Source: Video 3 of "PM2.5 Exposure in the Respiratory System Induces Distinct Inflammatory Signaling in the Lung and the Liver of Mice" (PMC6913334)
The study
The authors put fine particulate matter (PM2.5) into the airways of mice and examine immune cells in the lung and the liver 24 h and 48 h later, using intravital imaging and other methods.

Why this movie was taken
It is the untreated reference for the liver. Living, anaesthetised LysM-GFP mice received deionized distilled water intratracheally instead of PM2.5. The liver was exposed surgically, laid on a silicon bed under a cover glass and filmed by two-photon microscopy (880 nm). Green: LysM-GFP cells, labelled as neutrophils. Red: blood vessels, filled with injected 70 kDa Dextran-Texas red. Left panel: 24 h after water; right panel: 48 h after water. The printed clock runs from 00:00 to 25:00, probably min:s; the frame interval is not stated. Scale bar 50 µm. Organ and treatment come from the caption and file number; they are not printed in the frames shown.

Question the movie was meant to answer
How many neutrophils are in the control liver, where are they relative to the vessels, and how do they move and look over time?

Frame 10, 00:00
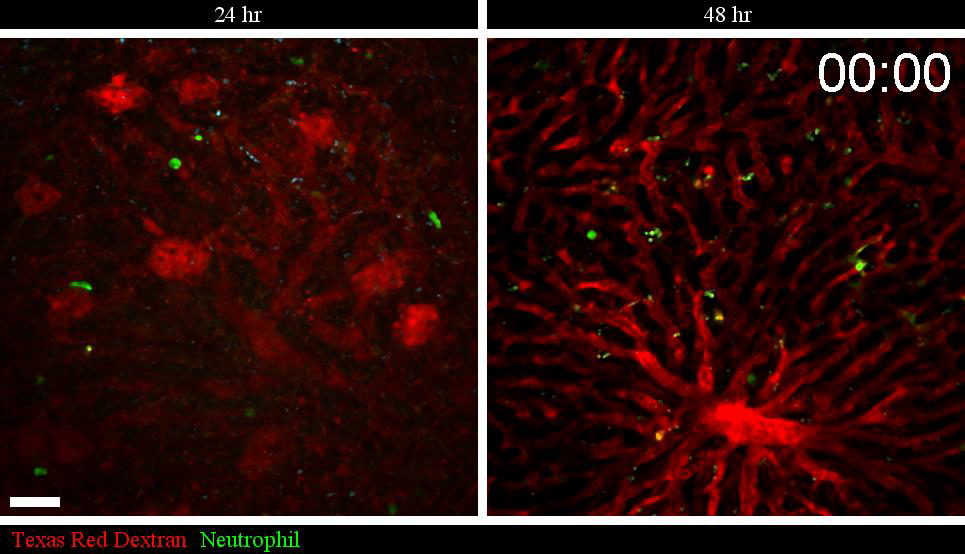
In the liver, blood from portal venules and hepatic arterioles percolates through sinusoids between plates of hepatocytes and drains into central veins. The 48 h field shows this plan: dextran-filled sinusoids converge on a bright, wide vessel, almost certainly a central vein, and the unfilled gaps between them are hepatocyte plates. Plasma label reaches the whole network, so it is perfused, though one frame cannot show flow. In the 24 h field dextran forms diffuse patches roughly 50 µm across with few resolved sinusoids; the plane is perhaps closer to the capsule or poorly focused, so vessel position is harder to judge there.

Neutrophils normally patrol sinusoids in small numbers, and inflamed liver retains more of them. This water control sets the baseline for asking whether inhaled particles provoke such a remote response.

At the start, LysM-GFP cells are few and scattered, with no large aggregates. At 24 h a handful are bright, some rounded at about 10 µm and others elongated, as if crawling or squeezed in a narrow channel. At 48 h a few cell-sized bodies lie among many clustered specks too small to be whole neutrophils, probably autofluorescent granules or parts of Kupffer cells, since LysM also marks macrophages. Counting every bright spot would therefore overestimate neutrophils.

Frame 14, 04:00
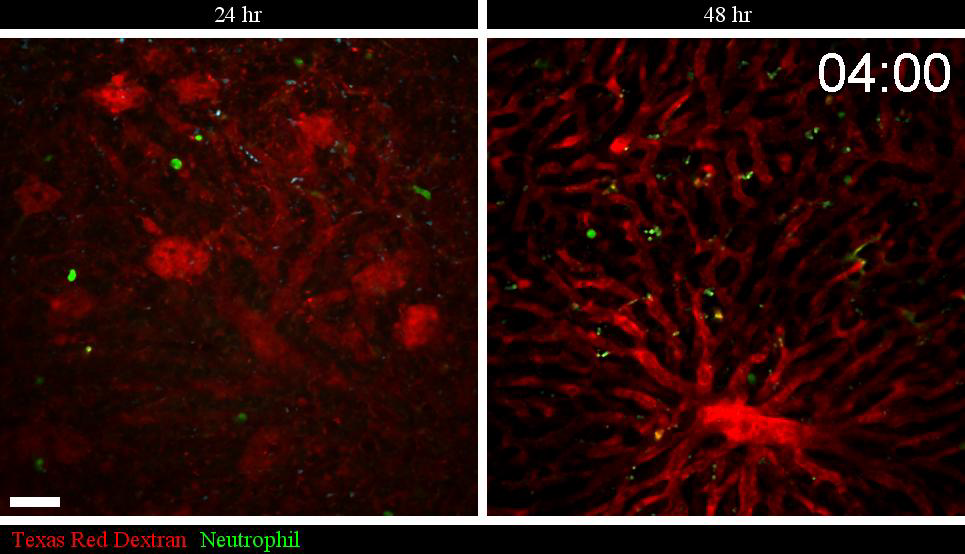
Neutrophils in the control liver are mixing slow crawling, arrest, departure and arrival, which fits low-level surveillance. At 24 h, two elongated cells migrate. One covers about 30 µm in 4 min, fastest in the first two minutes, then slows as it swings its long axis round and dims, probably tilting out of the plane. The other contracts, rounds up and re-extends in a new direction, advancing only about 15 µm. Such shape cycling suggests actin-driven crawling rather than passive drift, since a nearby round cell and the dextran patches barely move.

At 48 h, a bright round cell holds still for the first minute and is gone by 02:00. The spot where it sat then brightens with dextran, as if plasma refilled the lumen it had plugged. It probably detached into the flow, although moving out of focus is possible. A thin branched body remains there, perhaps a Kupffer cell. Also at 02:00, a faint cell-sized body appears near the clock, far from that site, and then stays put: one neutrophil leaves the view as another enters. The clustered specks stay fixed, supporting the view that they are not motile neutrophils.

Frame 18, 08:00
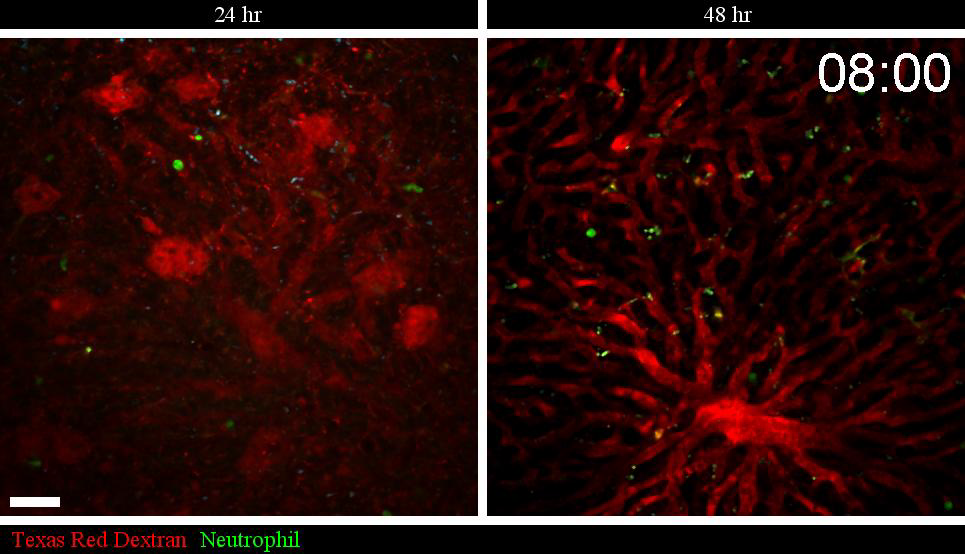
Control neutrophils keep relocating in separate bouts of crawling and sudden steps. At 24 h, the cell that had been reorienting crawls about 14 µm, smears into a ragged, elongated shape and dims from 06:00; it probably leaves the focal plane rather than losing GFP. The other elongated cell advances about 10 µm. A fainter cell jumps about 12 µm within one minute, by 05:00, then stalls. The bright round cell creeps only about 2 µm, so these displacements are not tissue drift.

At 48 h, one round cell remains arrested throughout. The body that appeared at 02:00 stays until 07:00; by 08:00 its place is empty and a cell lies about 28 µm away, partly behind the clock digits. If this is the same cell, it released and travelled faster than the crawlers here, perhaps carried along a sinusoid. A second cell-sized body appears at the field's far corner between 07:00 and 08:00, arriving by flow, from beyond the edge or from another depth. No cluster forms.

The sinusoid beside the branched body loses much of its dextran signal again, while one feeding the central vein brightens. Local plasma content or focus evidently fluctuates, which weakens my earlier suggestion that a departing neutrophil unplugged that sinusoid.

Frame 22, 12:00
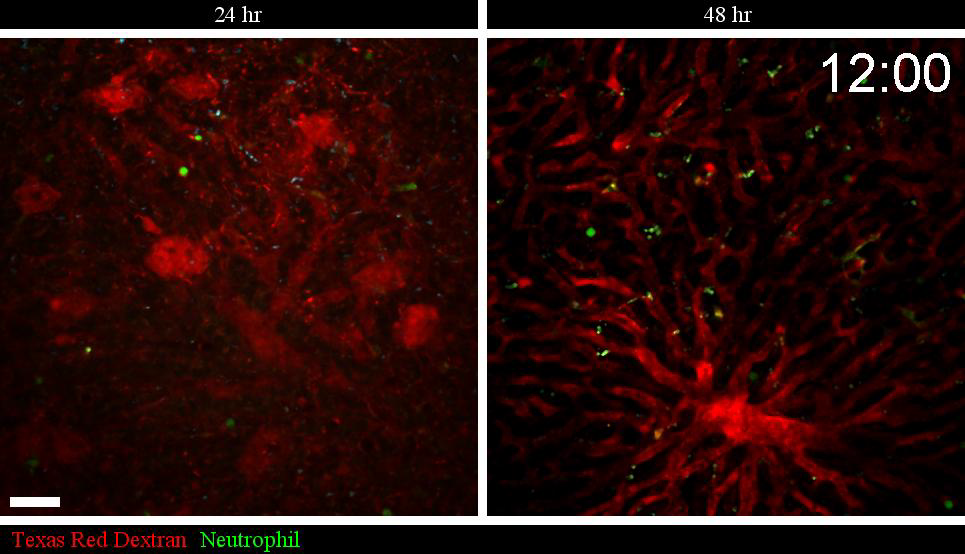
Control neutrophils are still alternating between arrest and short moves, and parked cells are not permanently fixed. At 24 h, the bright round cell shifts about 8 µm, mostly between 09:00 and 10:00, then stops again. Neighbouring spots and dextran patches stay in place, so tissue drift does not explain the move. The cell ends on a dextran-positive spot, and its profile narrows in the same minute from about 11 to 9 µm across. It may have squeezed into a small plasma-filled lumen; tilting, condensation as it dies, or capture by a dextran-loaded phagocyte are also possible. The elongated cell keeps its length of about 20 µm until 09:00, then shortens to about 15 µm while creeping a few micrometres. On the opposite side of the field, the other crawler, the one that had rounded up, moves on about 10 µm as it fades and is lost by 11:00, more likely by leaving the focal plane than by dying.

At 48 h, the round cell remains arrested. The cell that reached the clock area settles there by 10:00, and the one in the far corner stays lodged. The granular clusters stay fixed, and no cells gather. Dextran signal dims in one sinusoid feeding the central vein while its neighbour brightens, which could be uneven plasma flow or a small focus change.

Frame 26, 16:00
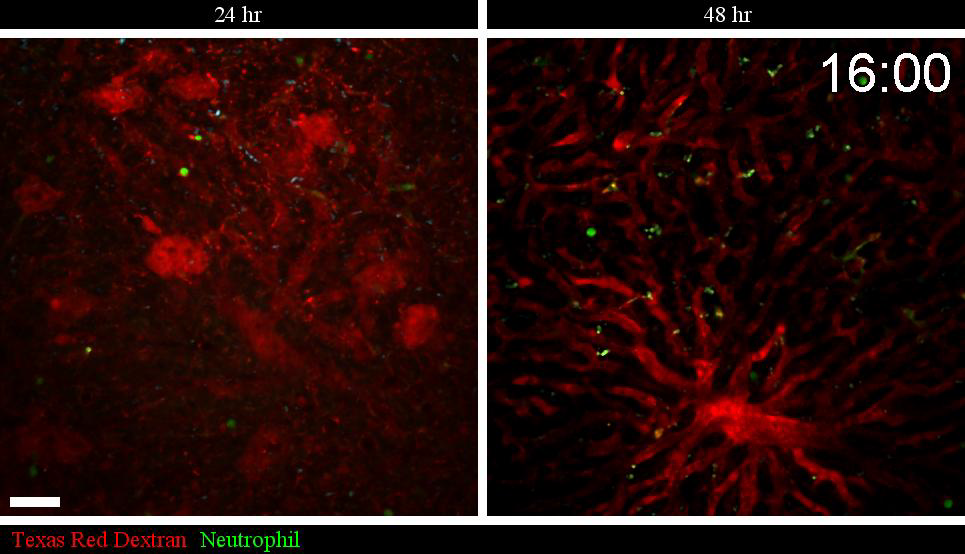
Control neutrophils have become mostly sedentary, which suggests long pauses between bouts of crawling. At 24 h, the bright round cell stays where its short move ended, so it has probably adhered or lodged. The elongated cell shifts only a few micrometres and dims, which could be slow crawling out of the plane. A faint cell near the field's edge moves about 9 µm in the first minute while its neighbours hold still, so motility has not stopped altogether.

At 48 h, the round cell remains arrested, now for 16 min, and a fainter cell-sized body beside the central vein also holds its place. The cell in the far corner has been lodged for about 8 min. The cell among the clock digits shows whenever the digits leave its position open and stays in one place, so it too has stopped after its earlier move. None attracts others.

Dextran signal falls and becomes patchy in one sinusoid entering the central vein, while another has brightened by 16:00. No neutrophil visibly arrives at or leaves either channel. These local changes ride on a fall across the whole field, to about two thirds of the starting signal. Plasma clearance of the dextran, bleaching or a focus change could lower the overall level, while shifting plasma and red-cell content could add the local differences.

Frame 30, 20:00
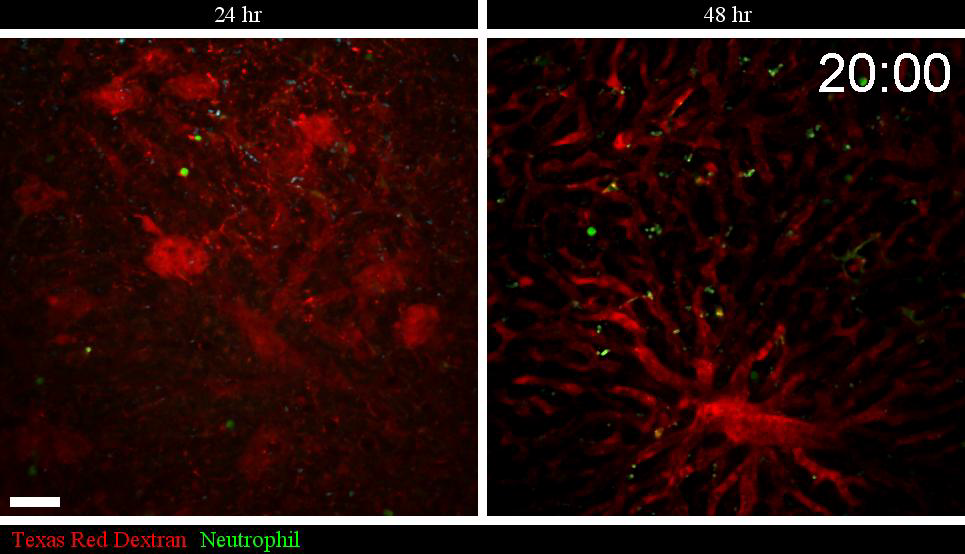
Neutrophil turnover continues in the control liver one cell at a time, without accumulation. At 48 h, the cell near the corner of the field stays until 19:00 and is gone at 20:00, after about 12 min of arrest. It vanishes in a single step, as it had appeared. Release into the blood would explain so abrupt a loss, though a move out of view cannot be excluded. The bright round cell has now been arrested for 20 min, and the cells beside the central vein and among the clock digits also hold their places. No new cell-sized body arrives in this interval, and none of the lodged cells draws others in.

At 24 h, the elongated cell is gone by 18:00, which supports a slow exit from the plane, and a faint cell near the upper edge also fades out by 20:00. The bright round cell stays put while a dextran-positive spot against it brightens. Plasma could be collecting beside it, or a neighbouring phagocyte could be taking up dextran.

At 48 h, dextran signal falls in several sinusoids draining into the central vein and in the field as a whole. Because the vein's profile changes too, a slight focus shift may contribute, so this is weak evidence of altered perfusion.

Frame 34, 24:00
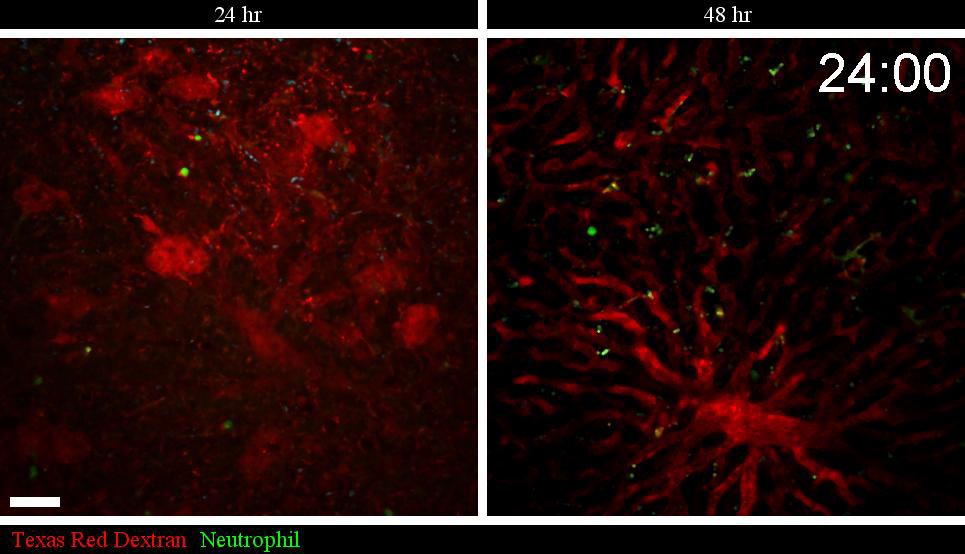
Neutrophils in the control liver remain sparse and almost entirely arrested, so the sequence nears its end without recruitment. At 24 h, the bright round cell holds its place and keeps a smooth, round outline; the bulge that seems to form at its edge is the neighbouring dextran-positive spot, not a GFP-filled protrusion. A fainter round cell in the lower part of the tissue shifts only a couple of micrometres, and another faint stationary body fades out by 22:00, probably by a change of depth. At 48 h, the bright round cell has now been arrested for 24 min, and the cell beside the central vein stays lodged. The cell among the clock digits was still in place at 23:00, though the digits hide it at 24:00. None gathers neighbours.

Sinusoidal dextran still fluctuates: one channel entering the central vein loses signal along part of its length around 21:00 to 22:00 and regains it by 24:00. Passing blood cells or uneven flow could do this without a lasting block. Beneath this, the field as a whole has dimmed gradually to a little over half its starting dextran signal. That fall could come from clearance of the dextran, bleaching or slow focus change, so it does not by itself show loss of perfusion.

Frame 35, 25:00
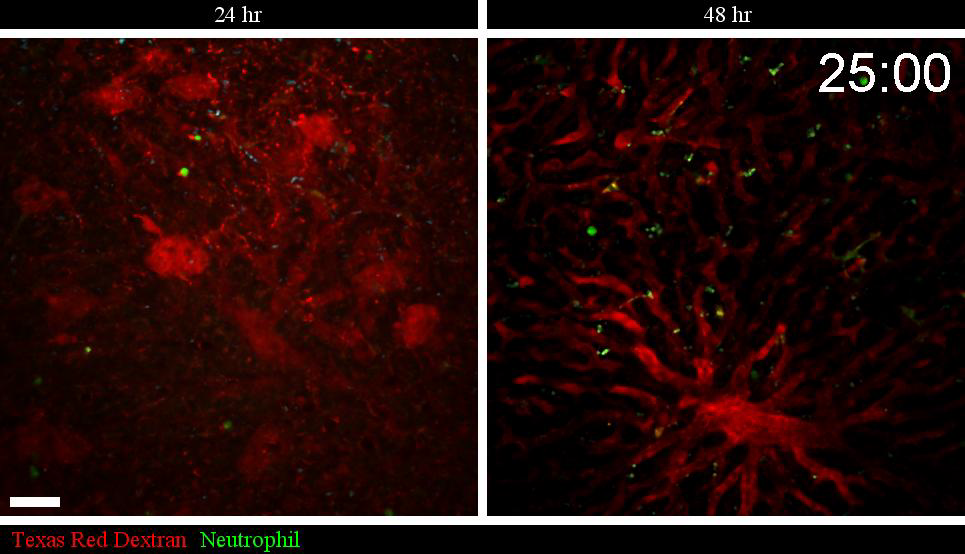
Control neutrophils end the sequence sparse and arrested, with no recruitment in this last minute. At 24 h, the bright round cell stays where it was, still round and still beside its dextran-positive spot, and the fainter round cell lower in the tissue is also still. At 48 h, the bright round cell has now been arrested for all 25 min, and the cell beside the central vein holds its place. The round cell now visible within the clock digits is not a new arrival: it has sat there since about 09:00 and the digits often hide it.

Dextran signal rises in some sinusoids without returning to its starting level, so uneven plasma filling, a lower plasma concentration of dextran and focus cannot be separated.

Over 25 min, neutrophils came and went singly, and those that crawled furthest did so early. This fits resting surveillance, though with so few cells and one field per time point it is a limited baseline.

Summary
In the liver, blood percolates through sinusoids between hepatocyte plates into central veins, and neutrophils survey this narrow network by lodging, crawling and leaving. The 48 h field shows dextran-filled sinusoids converging on a probable central vein. The 24 h field resolves few vessels and may lie near the capsule.

At 24 h, two elongated cells crawled and reoriented early, one covering about 30 µm by 04:00. Both later left view, by 11:00 and 18:00, most likely by changing depth. The bright round cell shifted about 8 µm, mostly between 09:00 and 10:00, narrowed from about 11 to 9 µm as it reached a dextran-positive spot, then stayed put.

At 48 h, a round cell disappeared by 02:00. Another appeared at 02:00, waited until 07:00 and then apparently moved about 28 µm within a minute to the area of the clock digits, where it settled. A third lodged in the corner from 08:00 to 19:00 and vanished by 20:00. One stayed arrested for all 25 min. Flow could explain these arrivals and departures, but so could changes of depth. Dextran rose and fell in individual sinusoids without a visible lasting block, while the whole 48 h field lost almost half its dextran signal. Clearance, bleaching or focus could cause that loss. No neutrophil cluster formed, so the tissue looked surveyed rather than inflamed.

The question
The movie answers it partly. Neutrophils are sparse: very roughly ten cell-sized bodies at 24 h, many faint, and about half that at 48 h, in fields nearly 0.5 mm wide (00:00). The clustered specks should not be counted: unlike whole cells, they also carry signal in a display channel that no label uses, as autofluorescence would. In this reporter the brightest cells are almost all neutrophils, while dim ones include macrophages and monocytes [PMC7527534], so the faint bodies are uncertain. At 48 h, cells lie among the sinusoids, one beside the central vein, with none visibly gathered along it (16:00, 25:00), but whether each is inside a lumen is unresolved. At 24 h, vessel position cannot be judged. Most cells are round and arrested, and the few elongated ones crawl, mainly by 08:00. A single plane, one field per time point and differing depth prevent a firm 24 h versus 48 h comparison.

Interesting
1. At 48 h, a thin branched LysM-GFP body keeps its position while its processes change between 08:00, 20:00 and 25:00. It may be a Kupffer cell probing its sinusoid; such cells extend moving protrusions in healthy mouse liver [PMC9525399]. Confidence is moderate, because focus could alter its outline. F4/80 or Clec4F antibody labelling with z-stacks would test this.

2. At 24 h, fine dextran-positive threads and specks become more numerous in the upper tissue, by roughly half by 16:00, and then level off. Endothelial or Kupffer cells could be taking up dextran, or it could be leaking into the interstitium. Average dextran signal also rises in both fields of the particle-treated liver movie, so a rise is not peculiar to this control. Confidence is low, since a focus shift could reveal them. Depth-corrected stacks with endothelial and endosomal markers, plus a larger dextran, would separate these.

3. Also at 24 h, dextran patches roughly 50 µm across persist, some with dark spots inside. Similar bodies lie beside well-resolved sinusoids in the particle-treated liver, where some bright, angular ones are present at 25:00 but not at 00:00. That favours superficial hepatocytes made permeable by surgery or handling over vessels cut obliquely. Confidence is low to moderate. A membrane-impermeant death dye and three-dimensional vessel tracing would test this, which matters because local injury can itself attract neutrophils.

